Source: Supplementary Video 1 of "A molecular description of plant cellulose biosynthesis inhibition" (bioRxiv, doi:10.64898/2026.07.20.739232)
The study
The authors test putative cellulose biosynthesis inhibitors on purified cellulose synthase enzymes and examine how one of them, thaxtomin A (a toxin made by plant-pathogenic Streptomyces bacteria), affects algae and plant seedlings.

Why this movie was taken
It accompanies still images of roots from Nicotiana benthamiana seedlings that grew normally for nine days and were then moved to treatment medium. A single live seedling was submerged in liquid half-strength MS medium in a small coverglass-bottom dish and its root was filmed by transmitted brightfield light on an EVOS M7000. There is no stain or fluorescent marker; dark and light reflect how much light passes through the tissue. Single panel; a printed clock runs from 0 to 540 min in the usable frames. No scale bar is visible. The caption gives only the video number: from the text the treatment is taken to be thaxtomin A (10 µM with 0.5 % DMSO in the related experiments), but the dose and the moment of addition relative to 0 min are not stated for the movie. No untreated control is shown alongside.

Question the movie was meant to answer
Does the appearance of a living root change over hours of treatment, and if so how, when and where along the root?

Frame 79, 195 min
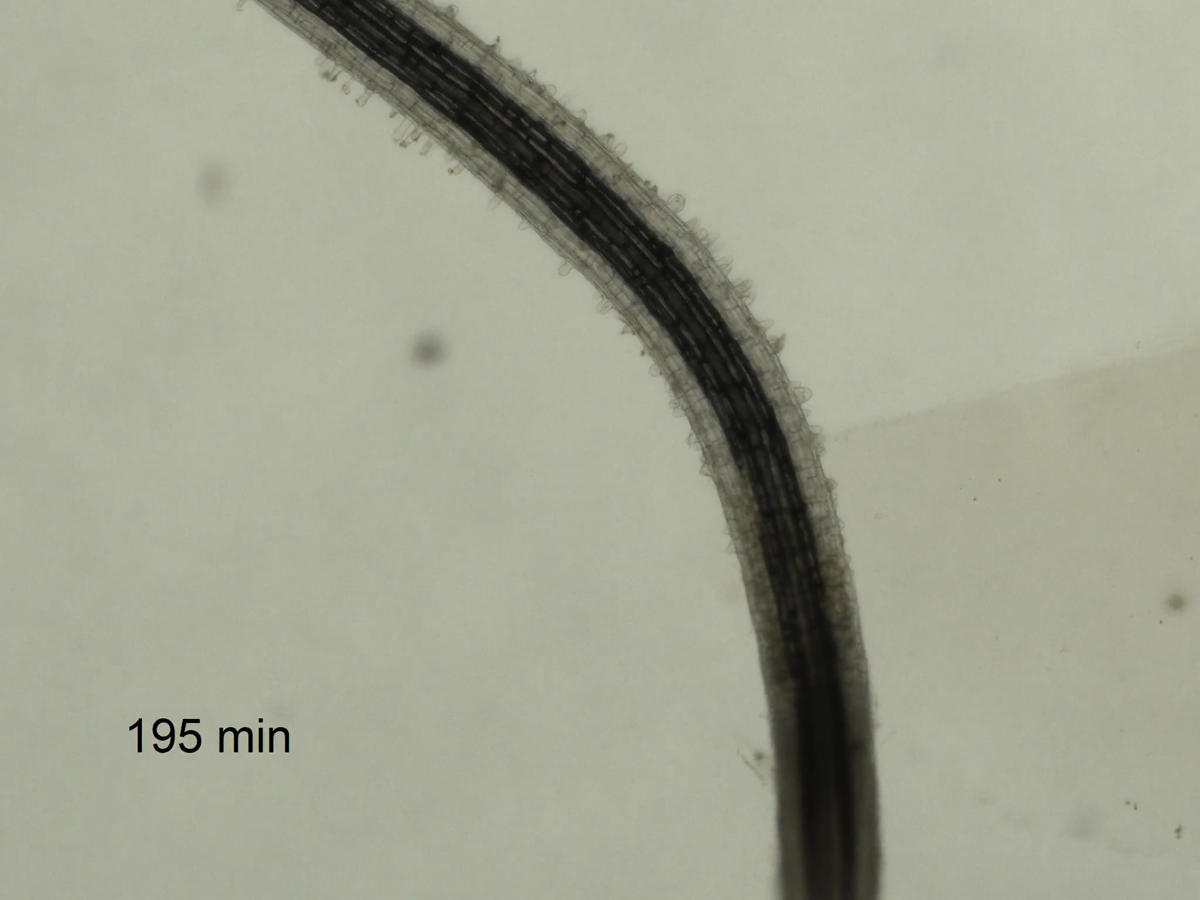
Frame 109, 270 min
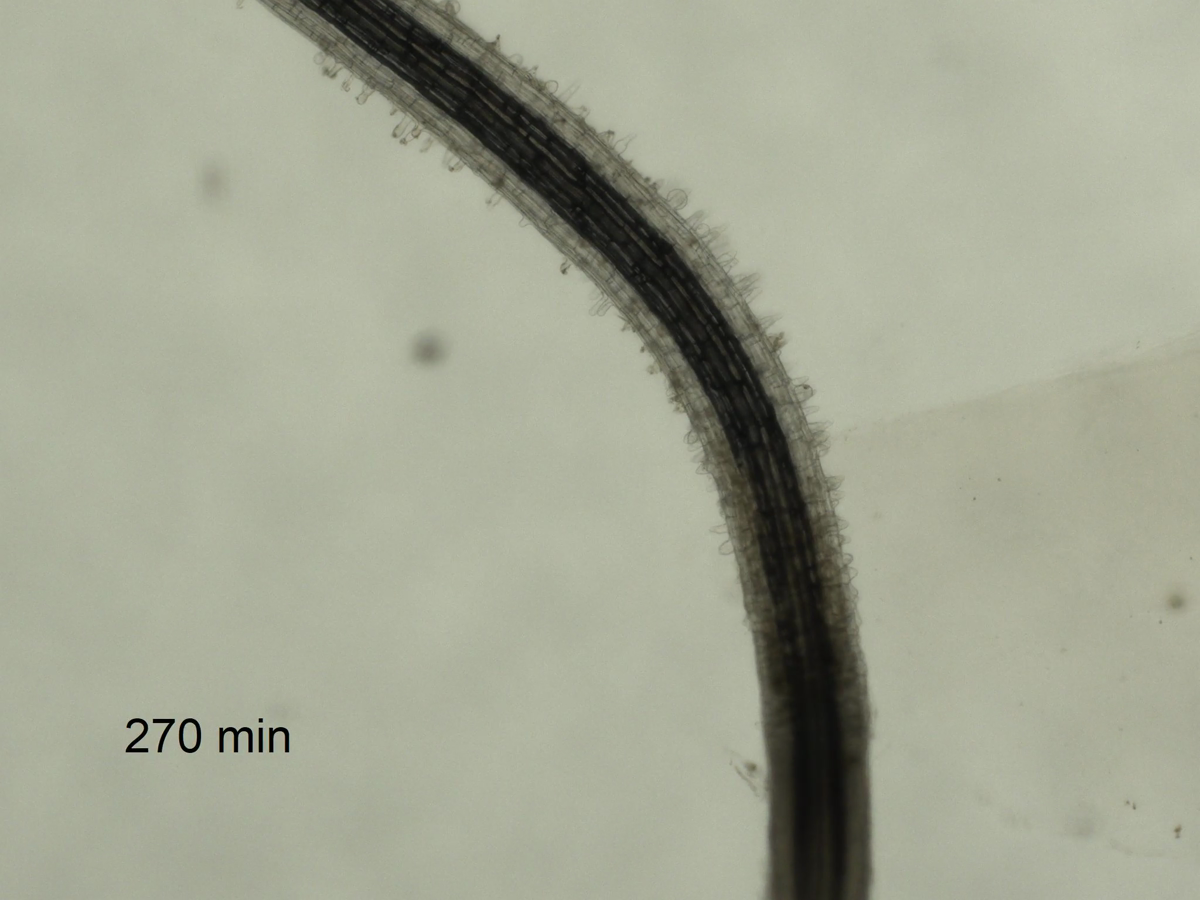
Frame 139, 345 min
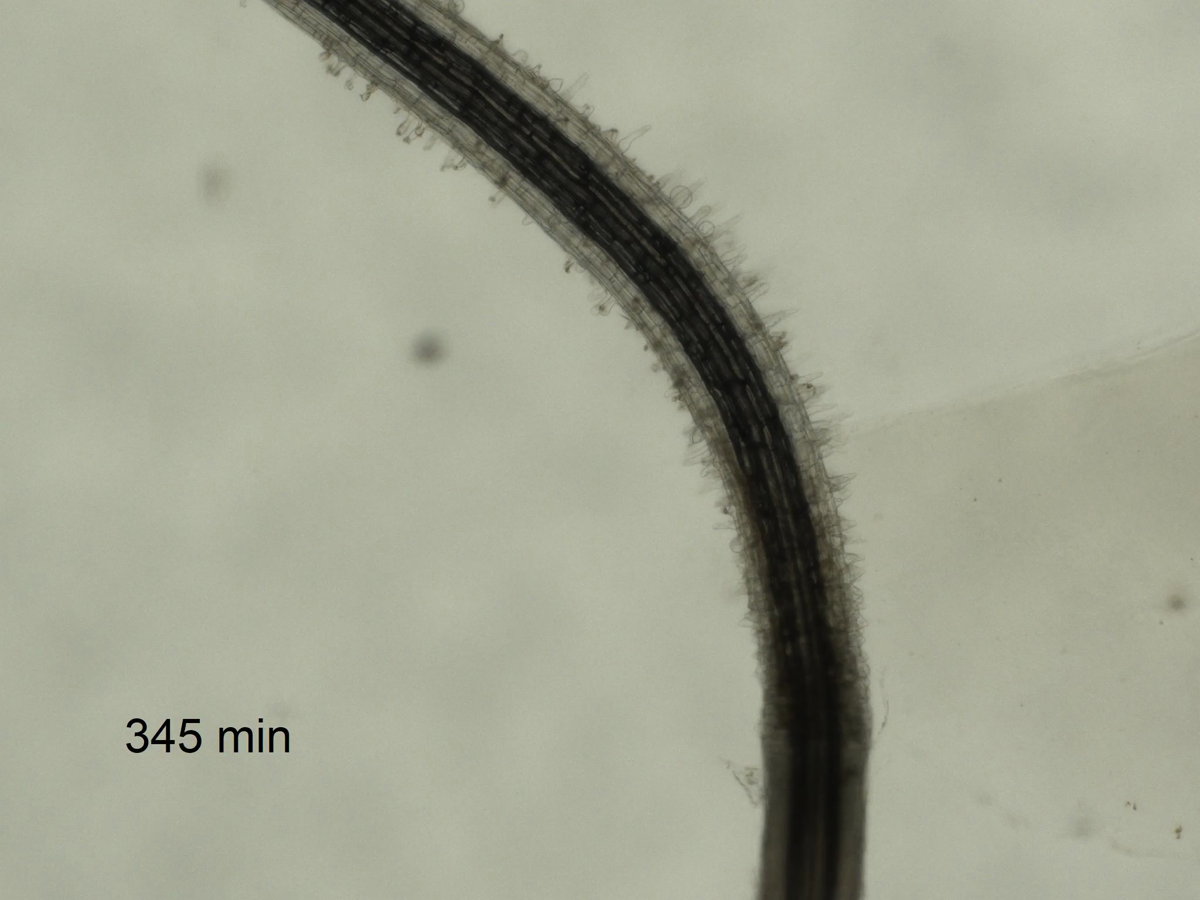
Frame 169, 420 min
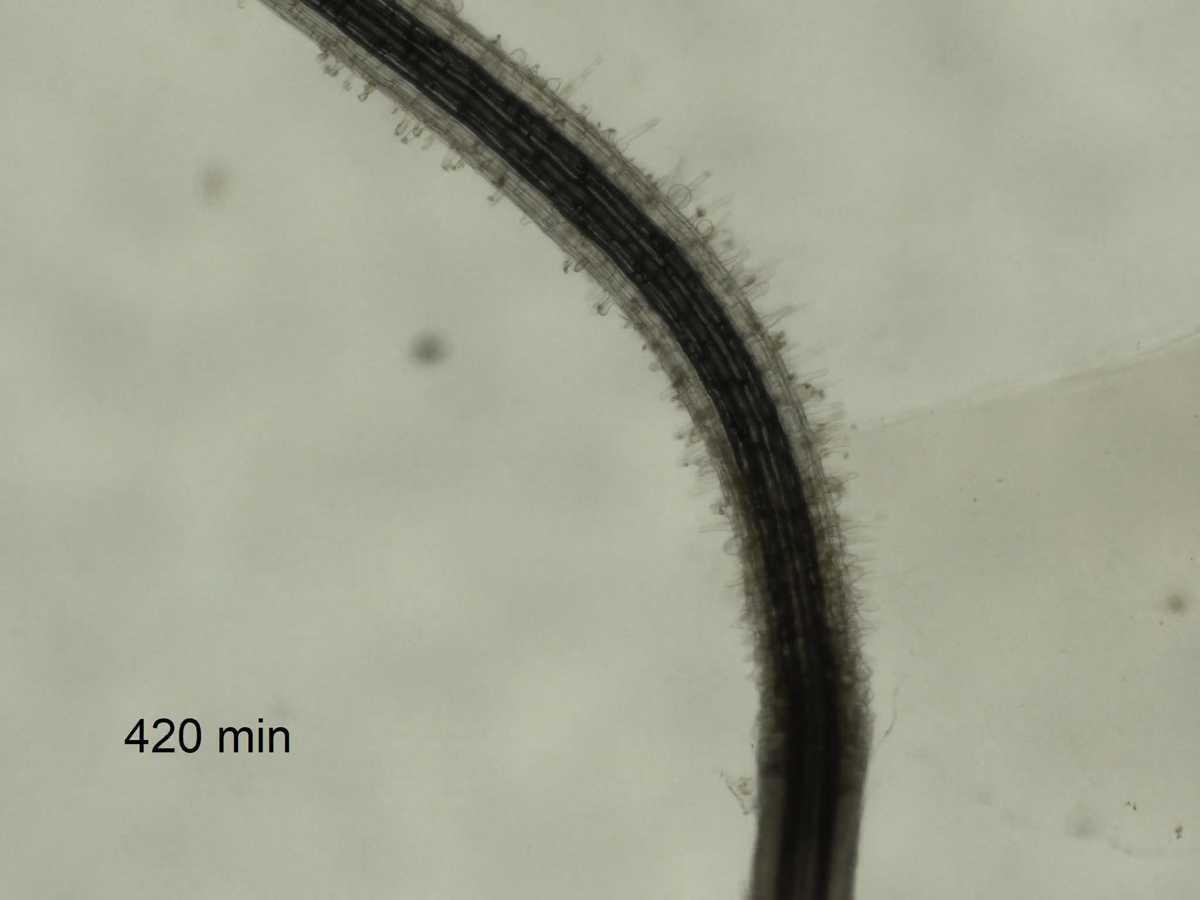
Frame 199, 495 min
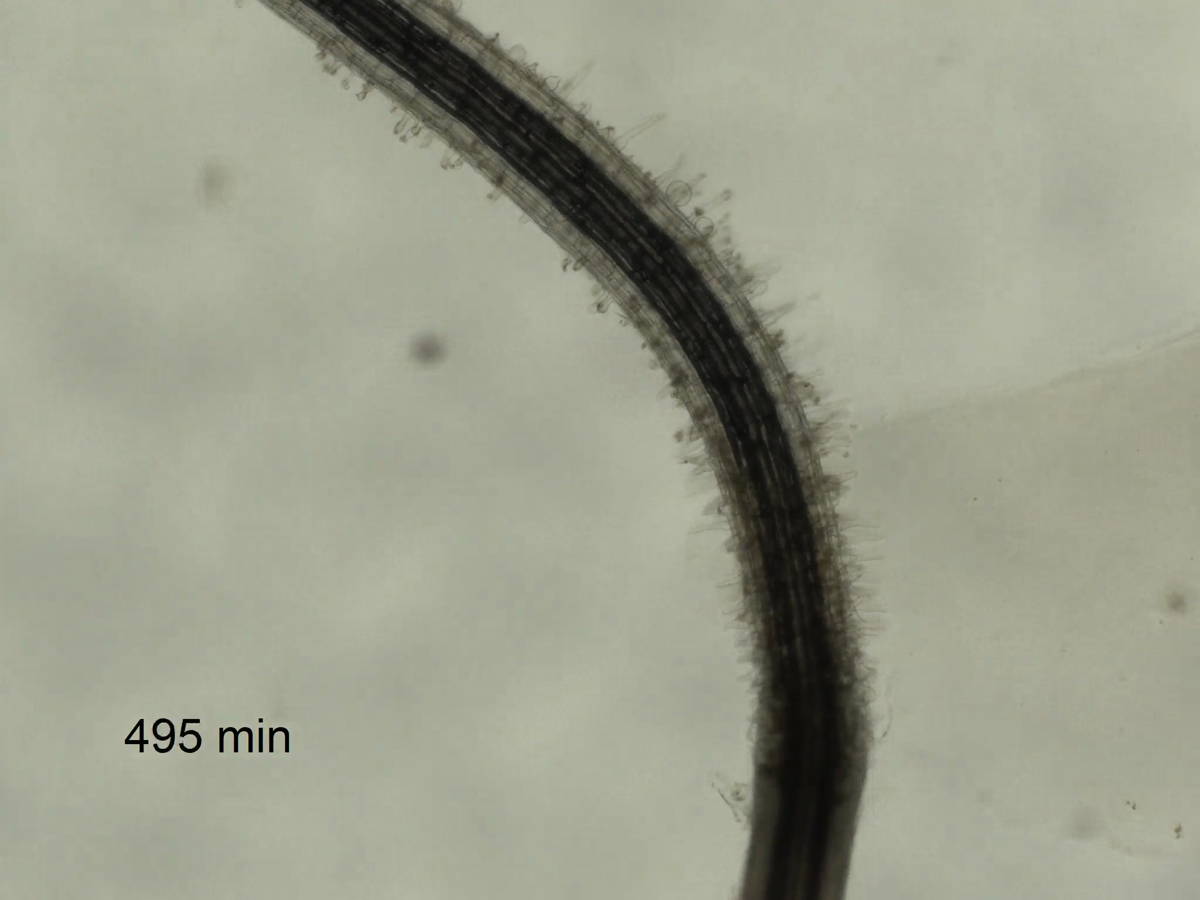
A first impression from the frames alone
Turgid hairs form and lengthen through discoloured tissue. Seen: domes emerge on the browned zone by about 225-270 min, and many become narrow, pale-walled projections that lengthen up to 420-495 min while the underlying tissue stays brown. Known: hair tip growth needs turgor and continuing wall delivery. Inference: browning does not mark uniform death of the epidermis. It may lie in deeper cells, in the wall or apoplast, or in selected cells.

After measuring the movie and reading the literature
Root hairs keep growing over browned root tissue
In one root taken to be treated with the toxin thaxtomin A, tissue turned brown within about three to four hours, yet 14 of 15 tracked root hairs over the brown zone kept lengthening for hours afterwards, so browning did not mean that those surface cells were dead.

The question is whether a browned stretch of root, taken to be treated with thaxtomin A, is dead at its surface. What could not be tested comes first: there is no viability dye, optical section, phenolic stain or control movie, there is one root, and dose and time of addition are unknown. What follows is about visible growth and colour; cell life is inferred from growth and cause is not tested.

The file holds 37 real exposures 15 min apart. After correcting for tissue movement, browning at rows 550-650 reaches half its change at 150-195 min on both flanks and then stays roughly level; on the right flank nearer the bend it is later, 255 min. Hairs follow. Domes stand out from 210-255 min and are traced into narrow projections. Of 15 projections visible late in the brown zone, 14 gained at least 8 px between 330-360 and 480-525 min, one stayed flat and none retreated; the same detector finds a median change of only -0.5 and +1.0 px before hairs appear. These 15 were chosen for being long late, so bulges that never lengthened are not counted. Growth is uneven: two isolated hairs advance at 0.18-0.19 px/min, most others at about half that. On an inferred scale the fastest is about 0.5 µm/min.

Continuous tip paths on both flanks argue against refocusing, and narrow walled shapes argue against leaked contents. At the paler bend, 7 of 16 projections still grow late and 6 of 16 are static, some of them ballooned with dark tips. Bulging on a few right-flank rows began before local browning, so what is shown is lengthening after browning, not always initiation after it.

Where is the brown? On the right flank the outer 8 px gain none while deeper tissue gains strongly; on the left the outer layer does gain a little, which weakens a purely sub-epidermal reading. Figure 6a at 24 h shows a brown core under a paler outer layer with pale hairs.

The paper reports browning and 'severely stunted' new hairs and pictures the end state; I found no timing, hair rate or layer in the passages read. Supplementary figure images could not be displayed. The nearest paper opened, on potato tubers, already separates thaxtomin browning from the degree of cell death. What is left as new is the timed lengthening of hairs over already-browned root tissue: a modest new case of a known kind. The tentative fresh point is that stunting here looks like slow growth and early stop, beyond the bulge stage. A control movie with viability and phenolic imaging by layer would settle it.

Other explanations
1) Refocusing or root rotation reveals existing hairs (0.07 as main cause). For: sharpness changes over time, the stele shifts a little. Against: the edge is smooth beforehand, domes are followed into projections, both flanks lengthen together, and the same detector gives about 0-1 px median change before hairs appear. No z-stack exists to exclude it outright.
2) Passive swelling or extruded contents of dying cells (0.08 for brown-zone hairs). For: some wide balloons near the bend darken at the tip and 6 of 16 bend projections are static late on. Against: brown-zone projections are narrow, have walls and advance for two hours or more.
3) Epidermis itself browned but alive (0.25). For: left-flank surface gain of 0.03-0.04. Against: no gain on the right flank; pale outer layer in Fig. 6a. This rival keeps the conclusion that browning is not uniform death.
4) Lamp or display change makes the brown (under 0.03). Against: normalised to background and localised along the root.
5) Browning caused by submersion or imaging, not toxin (0.1). No control movie; DMSO roots at 24 h in Fig. 6a are not brown.

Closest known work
NEAREST, opened in passages: PMC9737112. Same: thaxtomin A browning differs between potato varieties while cell death does not, and is attributed to phenolics, so browning is not a readout of death. Differs: tuber slices, endpoints, no hairs; TA did raise cell death there. Left as new: timed hair lengthening over already-browned root tissue.
PMC10828196 (opened, passages): cellulose-deficient roots show stunting, swelling and root hair induction on high nitrate; no match for browning in the keyword read.
PMC3655924 (opened, passages): TA on Arabidopsis roots, hypertrophy and necrosis; no passage on hair growth found.
PMC2396171 (opened, passages): procuste1 cellulose mutant, altered hair initiation; genetic.
PMC11641006 (opened, passages): CESA-less moss keeps tip-growing filaments while gametophore buds brown and stop; states that isoxaben does not inhibit CSLDs. Same contrast of tip and diffuse growth, other organism and cause.
PMC9851558 (opened, passages) and PMC13273347 (opened, passages): thaxtomin resistance in liverwort and another inhibitor; no matching hair result found.
PMC5052636 and PMC6873746 (abstracts only): maize CSLD5 mutant hairs stop at the bulge; TA-induced death in cell suspensions.

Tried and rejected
The row-by-row detector of a check was biased by neighbouring hairs, edge blur and uneven late light (some rows show apparent late shortening, e.g. row 558 from 36 to 24 px at 465-495 min); lengths now come from tissue-following coordinates, where no hair retreated by 4 px or more between 330-360 and 480-525 min. A hand-placed left colour patch in a check lay off the root (brightness 0.93). Raw radial colour profiles partly reflect light path, so gain per path was used. I earlier used row 345 as an example of a stalled bend hair; the wider count shows a mixed bend (7 of 16 still growing, 6 of 16 static), so a clean contrast between bend and brown zone is dropped. Mottled late background adds error to fringe values. Ten searches of open titles and abstracts found no time-lapse of hair growth over thaxtomin-browned root; that cannot exclude one.

